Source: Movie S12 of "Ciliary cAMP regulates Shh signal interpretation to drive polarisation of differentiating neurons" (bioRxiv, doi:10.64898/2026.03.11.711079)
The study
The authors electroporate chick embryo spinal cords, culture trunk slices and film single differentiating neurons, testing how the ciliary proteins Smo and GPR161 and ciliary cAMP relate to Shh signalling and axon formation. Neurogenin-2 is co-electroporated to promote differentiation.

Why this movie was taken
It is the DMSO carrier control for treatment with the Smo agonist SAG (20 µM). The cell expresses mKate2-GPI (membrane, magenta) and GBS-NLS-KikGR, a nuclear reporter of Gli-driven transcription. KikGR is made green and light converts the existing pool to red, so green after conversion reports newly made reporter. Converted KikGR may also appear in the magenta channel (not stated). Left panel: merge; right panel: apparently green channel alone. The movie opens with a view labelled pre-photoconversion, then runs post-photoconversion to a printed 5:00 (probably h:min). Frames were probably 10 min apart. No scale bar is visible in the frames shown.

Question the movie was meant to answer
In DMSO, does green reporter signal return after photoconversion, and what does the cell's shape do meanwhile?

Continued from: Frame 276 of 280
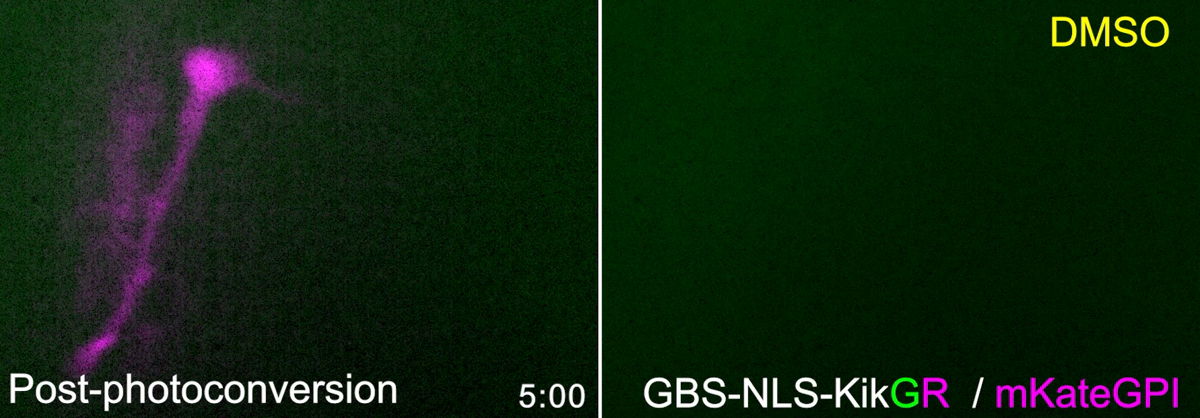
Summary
In the canonical pathway, known from other work, Shh frees Smo to act at the cilium, GPR161 leaves, ciliary cAMP falls and Gli becomes an activator. Here Gli activity drives nuclear KikGR, and mKate2-GPI outlines the membrane. Before conversion, the neuron holds unconverted KikGR, a persistent record of earlier Gli-driven transcription. It bears one long process and short, branched protrusions, one of which it begins to extend. Conversion clears the unconverted pool by 0:00.

The long process withdraws into the soma, mostly by 1:10. The favoured branch repeatedly compacts and reopens its growth cone, pulling back by about a quarter at 0:50, then advancing past its earlier reach by 2:10. A collateral grows from 2:40 to 3:40, is a short spike by 3:50 and is gone by 4:20. By 5:00 the neuron has one long, nearly straight, axon-like process and a fine new filament from the soma. No nuclear focus of renewed reporter appears.

This fits earlier work in chick neural tube, where newborn neurons lose Gli activity at apical abscission, do not regain it while the apical process retracts, and then rebuild a cilium whose Smo-dependent, Gli-independent signalling supports the axon (PMC7252506). This movie shows neither the cilium nor that second pathway.

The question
No: unconverted KikGR shows no clear nuclear return in DMSO between 0:00 and 5:00. The nuclear signal is clear in frames 1 and 41 and absent in frames 89 (0:40), 175 (2:40) and 276 (5:00). Any excess in the last hour is only 1–2% of the starting signal, too small to separate from uneven background. Meanwhile, the neuron loses its long process and builds a single axon-like one through repeated probing and retraction.

Companion movies show what the absence is worth. In a SAG-treated neuron, nuclear reporter is clear by about 3:00 and bright by 4:00–4:20; in progenitors it reappears only after about 4 h; in an untreated axon-bearing neuron it shows no clear return over nearly 12 h. Absence here is therefore uninformative for the first 2–3 h and meaningful afterwards. Low Gli-driven synthesis is the likeliest reading, though a slow or weak return beginning near 5:00 could be missed, and light damage is not fully excluded. Continued remodelling argues against gross damage. One control cell beside one SAG cell cannot establish causation.

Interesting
1. The shaft straightens as side branches disappear, at 3:40–4:20 and 4:40–5:00. Branches may pull on the shaft, so losing one releases tension. Confidence is moderate to low, because drift and growth-cone pulling could also straighten it. Laser-cutting a collateral and measuring shaft recoil would test this.

2. The main process reaches about a fifth farther from the soma between 3:30 and 4:20, mostly after its collateral has shrunk at 3:50. Growth of one branch is often accompanied by withdrawal of another, and modelling shows that competition for tubulin could produce this (PMC3911915). Confidence is low, since this is one episode and the main growth cone also advanced while the collateral grew. Tracking microtubule tips and membrane vesicles in both, then ablating one, would test it.

3. The soma forms a fine filament from 4:40, roughly on the side where the long process was lost. This could be an early dendrite or renewed exploration. Confidence is low, because refocusing on an existing filament is possible. Longer imaging through depth, with axonal and dendritic markers, would decide.

